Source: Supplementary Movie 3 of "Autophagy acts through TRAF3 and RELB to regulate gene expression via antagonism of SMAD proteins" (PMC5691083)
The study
The authors block autophagy, a pathway that degrades cell contents, in A549 human lung adenocarcinoma cells by short-term RNA interference (siRNA) or by gene deletion, and test what this does to the cells in culture and as tumours in mice.

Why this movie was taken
It is one of three movies accompanying the RNAi experiments on parental A549 cells. The targets are ATG5 and FIP200, two core autophagy genes. The caption does not say which condition is shown; by order it may be FIP200 siRNA, with a control and ATG5 siRNA in the other two, but this is unsure. One panel, grey transmitted-light images, apparently phase contrast from an Incucyte microscope; no fluorescent marker. The printed clock runs from day 2, 15:31 to day 3, 18:31 (27 h), with about 10 distinct images, so roughly 3 h apart; what the clock counts from is not stated. Scale bar 300 µm.

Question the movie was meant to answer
What happens to the number, shape and survival of the cells over time under this siRNA treatment?

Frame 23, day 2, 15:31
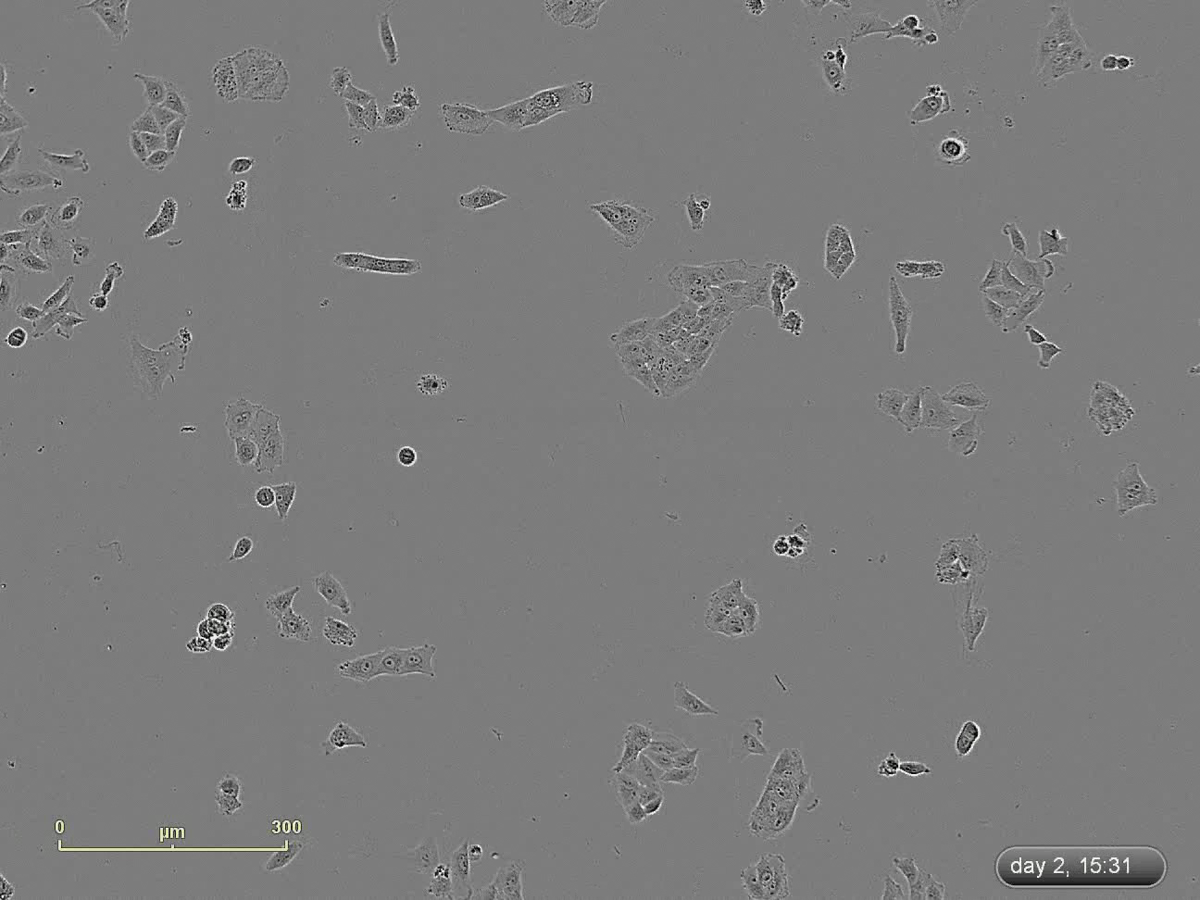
These are A549 cells, KRAS-mutant lung adenocarcinoma cells that attach, spread and divide into epithelial islands. Autophagy normally lets such cells enclose proteins and worn organelles in double membranes and deliver them to lysosomes for recycling. FIP200 belongs to the ULK1 complex that starts this process, while ATG5 helps attach LC3 to the growing membrane. The siRNA, whose target in this movie is uncertain, asks whether acutely losing such a factor slows division, alters cell shape or kills the cells. Autophagy itself is not visible here, since the contrast comes only from cell thickness and edges.

The culture is sparse but alive and cycling. Most cells are flat and adherent, as singles or in islands of a few to a couple of dozen, with cell–cell contacts and visible nuclei, and wide free substrate remains, so crowding should not limit growth. Several cells have rounded up for mitosis; in the close-up, at least three smooth, bright-rimmed spheres contain a dark bar, probably a metaphase plate seen edge-on. A minority are shrunken, knobbly or clustered into beads, which suggests blebbing and probably dying cells, though poor attachment or transfection stress could look similar. One frame cannot show whether division or loss is winning.

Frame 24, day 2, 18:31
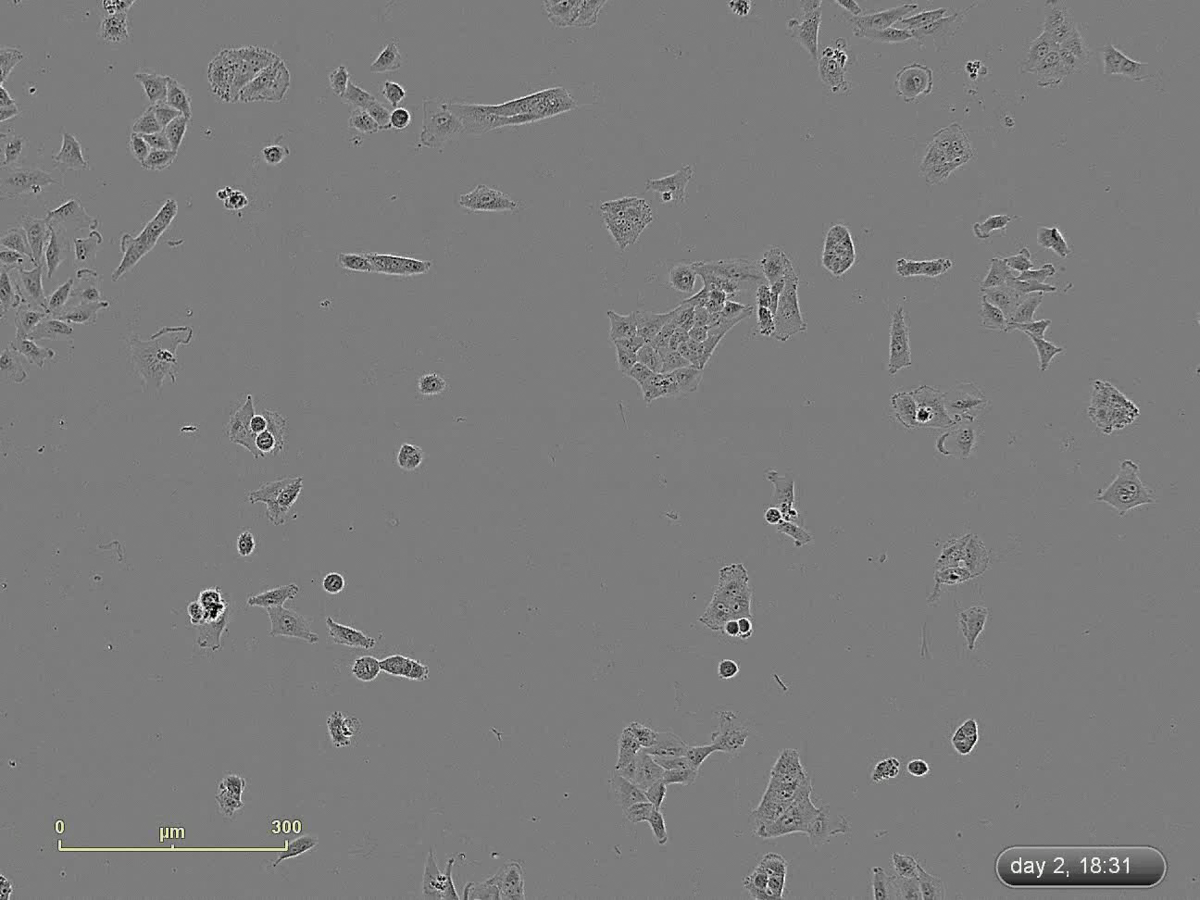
The A549 cells are still completing divisions, so the cell-cycle machinery remains functional under this siRNA, whichever target it hit. All three spheres with apparent metaphase plates have left that state within three hours. Beside the triangular cell, the sphere is replaced by flat cells, probably re-spread daughters; the isolated one is now a duller, lobed body, probably a young daughter pair. New cells are replacing them in mitosis: a flat cell has rounded into a sphere with a dark plate, and two round cells now sit within a small flat island, one with a plate-like bar.

My earlier suspicion that knobbly cells were dying was too strong, since one has elongated and spread, another has smoothed, and a flat cell now extends from the beaded cluster. Such blebbing can therefore be a reversible, weakly adherent state. A few flat cells have retracted and become knobbly instead, and their fate is unclear.

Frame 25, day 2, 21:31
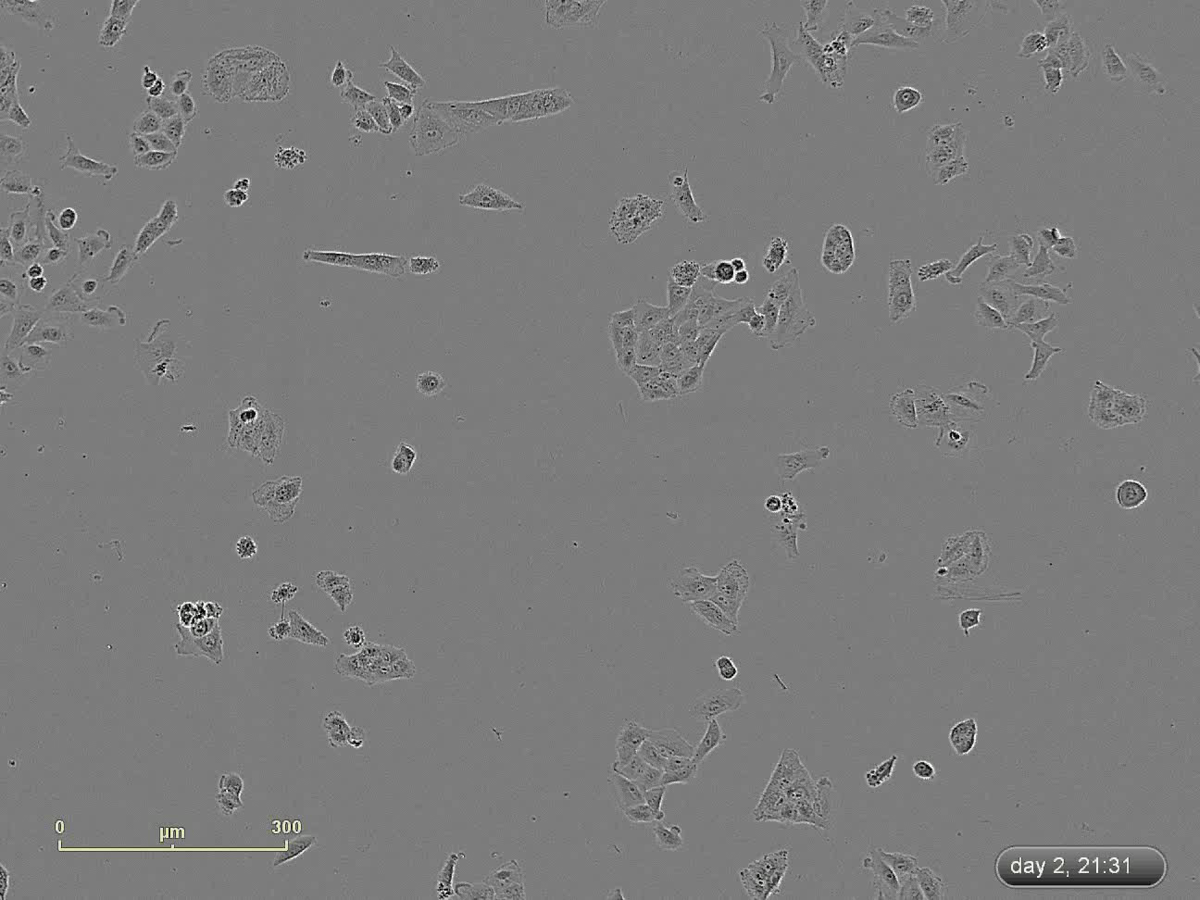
The A549 population is still turning mitoses into attached daughters, so cytokinesis and re-spreading work at this stage of the knockdown. The flat cell that rounded up with a plate three hours ago is now a flat two-cell pair, and the small island that held two round cells is mostly spread again, although one very dark, two-lobed body persists there, either a late division or a condensing, dying cell. The round pair beside another island has flattened too. By contrast, the lobed body left by the first isolated mitosis is still small, thick and bright-edged, so leaving mitosis has not yet led to spreading there. New rounding continues: the large triangular single cell has become a sphere, probably entering mitosis, and round cells have appeared within larger islands.

Several singles have instead become spiky and knobbly. Where one elongated cell lay, two blebbing bodies are now joined by a thin thread, perhaps daughters on an uncut midbody bridge, perhaps a retraction fibre. Because a knobbly group elsewhere has flattened, this probably reflects actomyosin contraction and weak adhesion rather than committed death. I see no clear net loss of cells.

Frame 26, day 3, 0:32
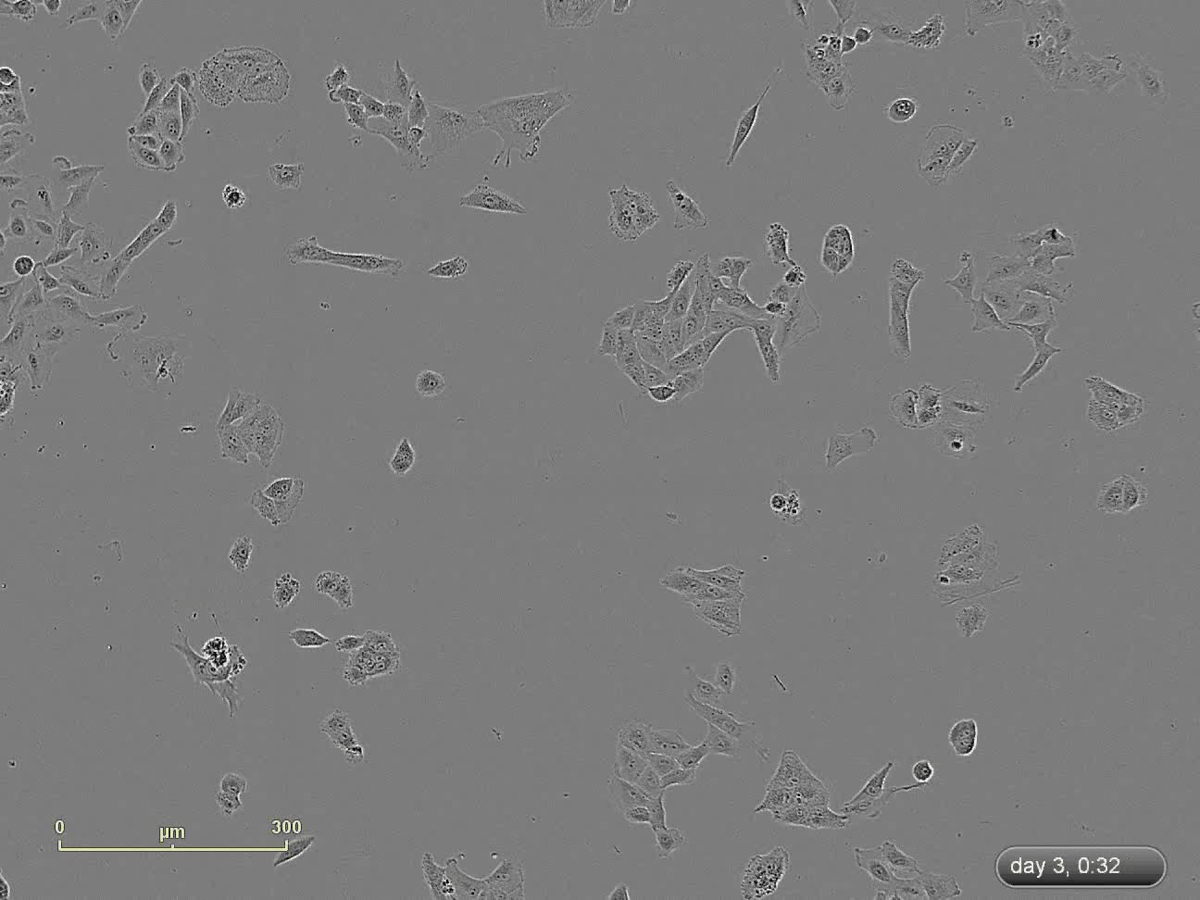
The A549 cells are still dividing and re-spreading, so growth outweighs any visible loss. The large single cell that had rounded up is now a flat, contacting pair, a division completed within about three hours. The very dark two-lobed body in the small island has been replaced by flat cells, which favours late division over the dying cell I had allowed for. Bright rounded cells at the edge of the large central island have also flattened, while a new sphere in the crowded group beside the left edge is probably entering mitosis.

Several knobbly singles have spread into angular or spindle shapes, again probably weak adhesion and cortical contraction relaxing as new contacts form. The thread between the two blebbing bodies is gone, but whether it was a midbody bridge remains unresolved. Not every cell recovers: one beaded cluster has compacted while its flat neighbours drew out into thin processes, and another beaded mass, possibly dying cells, has come into view at the left edge. Two compact bodies have barely changed, for different reasons. The isolated one held an apparent metaphase plate on day 2, 15:31, so it is probably a daughter pair that has not spread. The bright-edged dome beside the central island contains internal cell borders, so it is a tightly cohesive colony.

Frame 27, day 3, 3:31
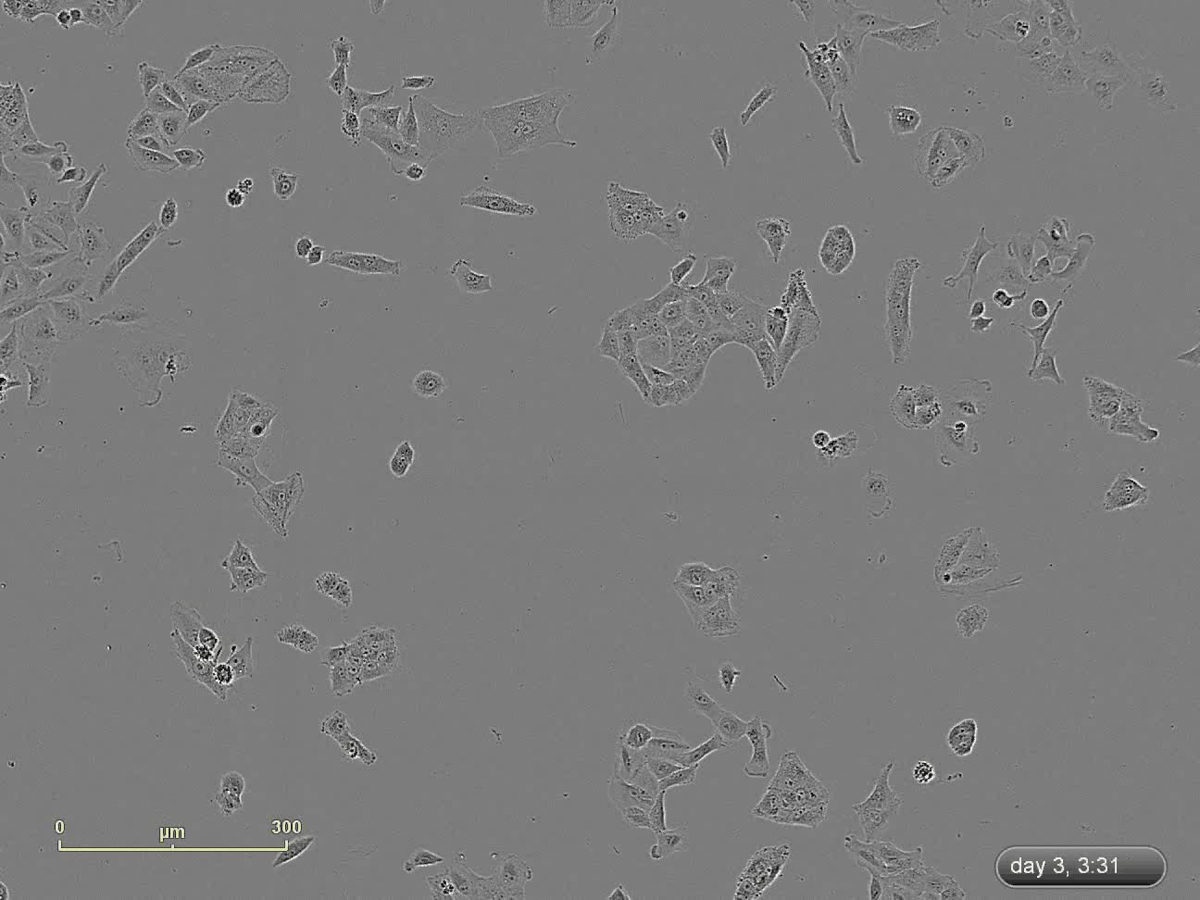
The A549 cells keep dividing and are also migrating enough to rebuild their islands, so motility and adhesion, like mitosis, remain functional. At one end of an elongated two-cell strip, two small round cells now sit side by side, probably fresh daughters. The sphere in the crowded left-hand group has been replaced by flat cells. The long spindle in that group is now a long cell tipped by a small oval one, but two cells already lay end to end there on day 2, 21:31, so this may be rearrangement rather than another division. Left of centre, two separate islands are now linked by a cell stretched between them.

The right-hand island has loosened: its cells have narrowed, and several round cells, including a small pair, lie among them, so mitotic rounding may be weakening its contacts. The compacted beaded cluster has partly resolved into flat cells around two persistent clumps, making my picture of it as failing too pessimistic. Against this trend, a sphere near the lower right has become a blebbing body detached from its neighbour, possibly dying. Growth still appears to outweigh loss.

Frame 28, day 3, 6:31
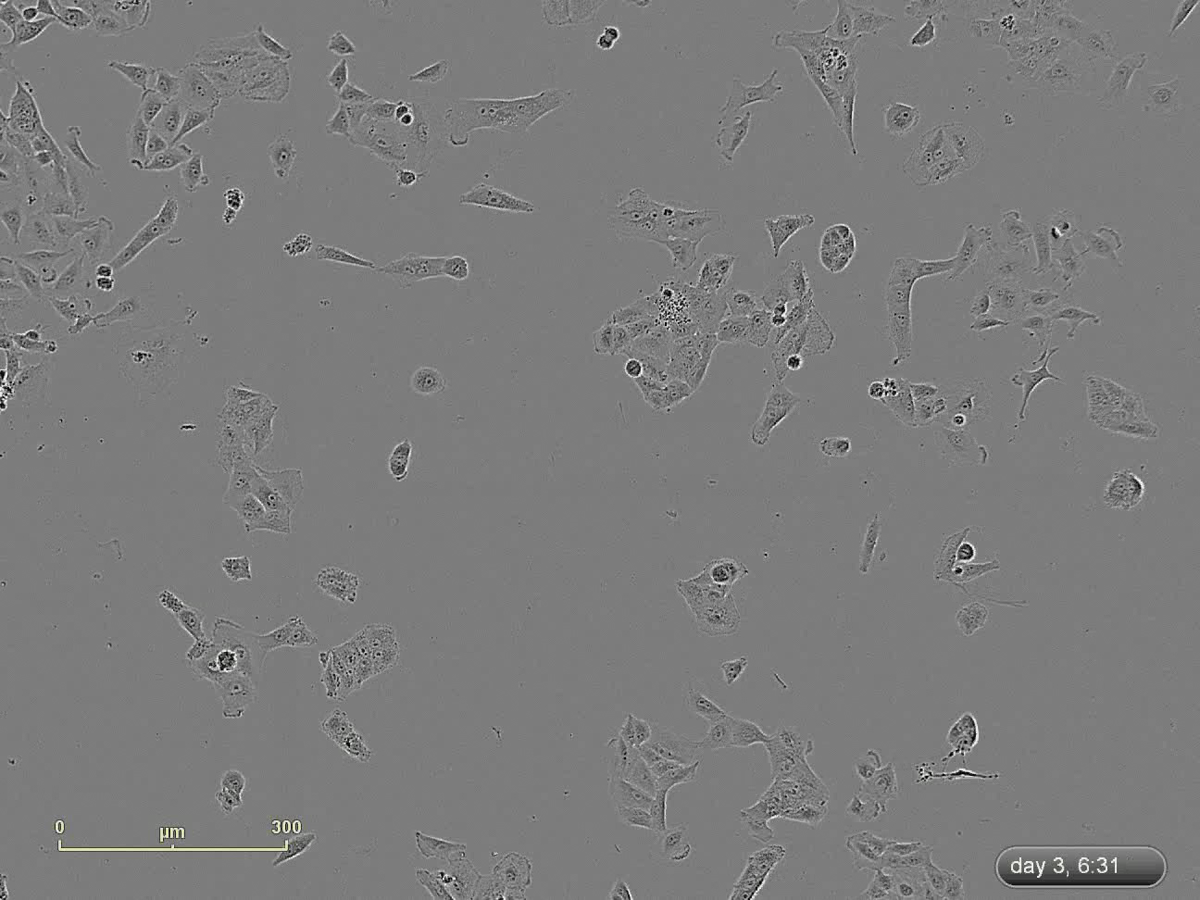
The A549 cells are still dividing and re-spreading, but this interval brings the clearest sign so far of cells dying. In the large central island, one patch that was intact has become a dense heap of granules and beads, probably an apoptotic cell breaking up among neighbours that stay attached; blebs alone reverse here, but fragmentation should not. Near the lower right, a bead cluster and stringy debris now occupy the exact place of the detached blebbing sphere, so that cell probably died too, although it could have joined the flat cells beside it.

Division continues around these losses: tight round pairs, probably new daughters, have appeared at the lower end of a narrow strip in the left group and within an island near the top, and fresh spheres sit in several islands. The right-hand island's round cells have mostly flattened, supporting temporary mitotic rounding. Where the round pair sat beside the elongated strip, a single blebbing body remains; the spindle cell next to it could be the other daughter or a cell from the strip. Motile cells have also bridged islands at lower centre and on the right. Gain still seems to exceed loss.

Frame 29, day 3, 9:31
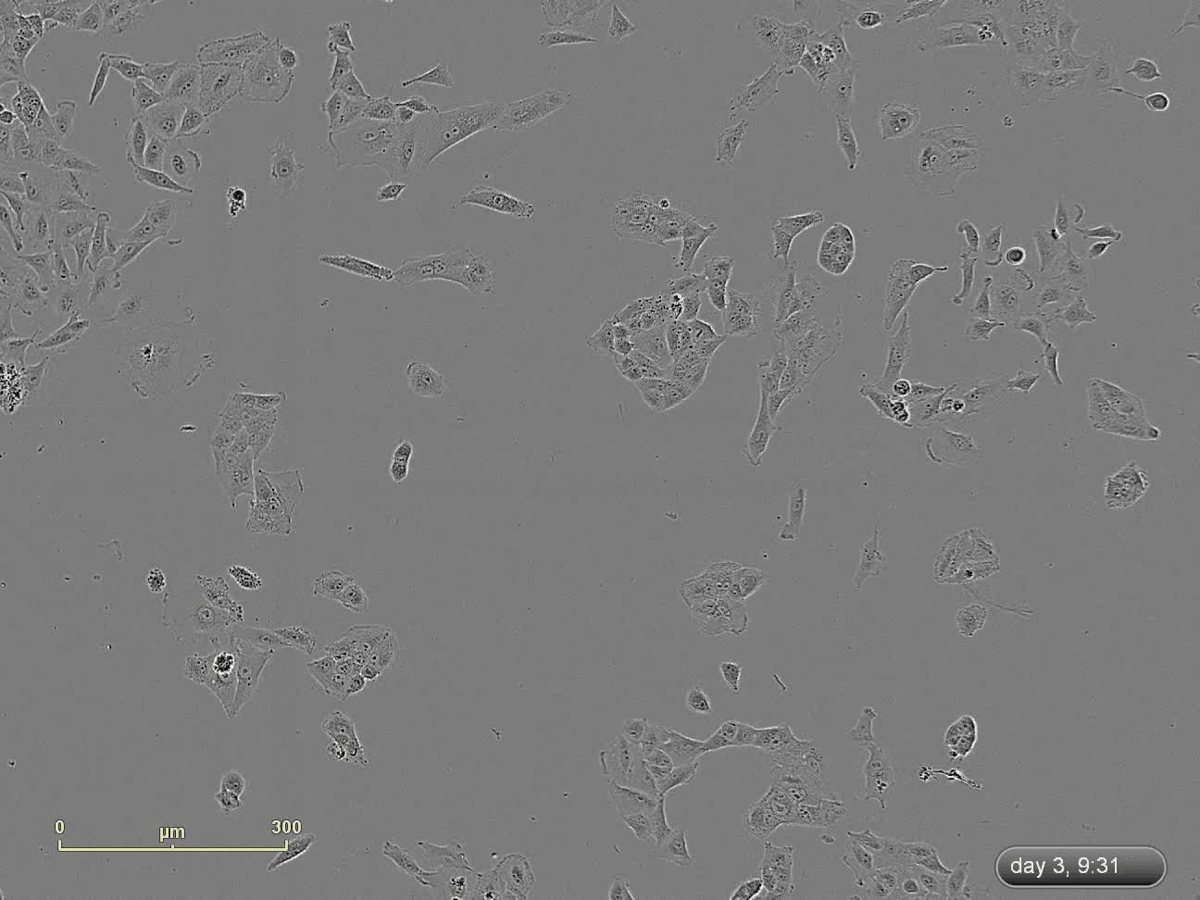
The central island has closed over its presumed apoptotic cell. The heap of granules has shrunk to a small beaded clump with some granules on or in adjoining cells, while the epithelium around it stays continuous. Neighbours probably engulfed part of the debris, as epithelial cells elsewhere can (PMC5712531), and some washed away; recovery of a badly blebbing cell is less likely but not excluded. A larger beaded mass at the left edge, in view since day 3, 0:32, is not clearing. The blebbing body beside the elongated strip is gone, either detached or merged with the knobbly spindle there.

The A549 cells keep dividing. In the small group at lower right, the sphere with a plate has given way to a compact flat island, so that mitosis probably finished and its daughters re-attached. In the central island a fairly flat cell now shows a dark bar, probably a metaphase plate, and a new sphere has rounded up in the right-hand group.

The right-hand bridge I reported has broken, with a spindle cell now reaching the island below, so those links are transient products of migration. Gain still appears to exceed loss.

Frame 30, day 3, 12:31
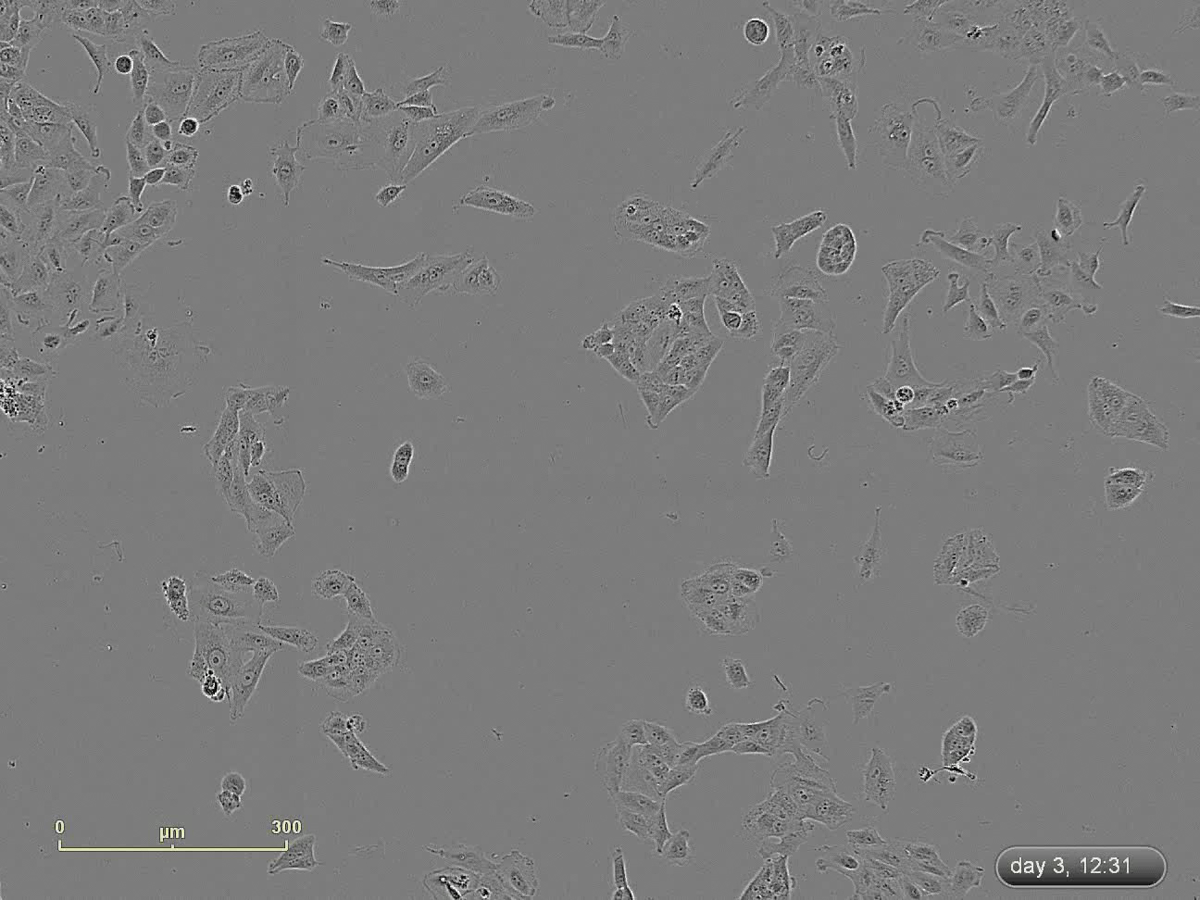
The A549 cells are still dividing and remodelling their islands. Along the edge of the upper-left group, stretched flat cells have given way to a tight knot of small, thick cells, probably recent daughters plus neighbours pulled in by contraction, with a new sphere beside them that is probably in mitosis. Among the right-hand cells, a sphere has been replaced by flat cells, consistent with completed division.

Migration now loosens islands as well as joining them: below the upper-left group, a compact sheet has drawn out into elongated cells with gaps between them, while a rounded single near the top right has spread and joined its neighbours. Two more knobbly bodies have flattened into spindles.

One isolated body remains a dense sphere with a bead cluster, as it was at 3:31, so it has failed to re-spread for at least nine hours and is probably dying or dead. The compact two-lobed body is also unchanged. It came from a cell with an apparent metaphase plate on day 2, so it is probably a daughter pair that left mitosis without spreading or separating. Losses remain scattered, without a population-wide collapse.

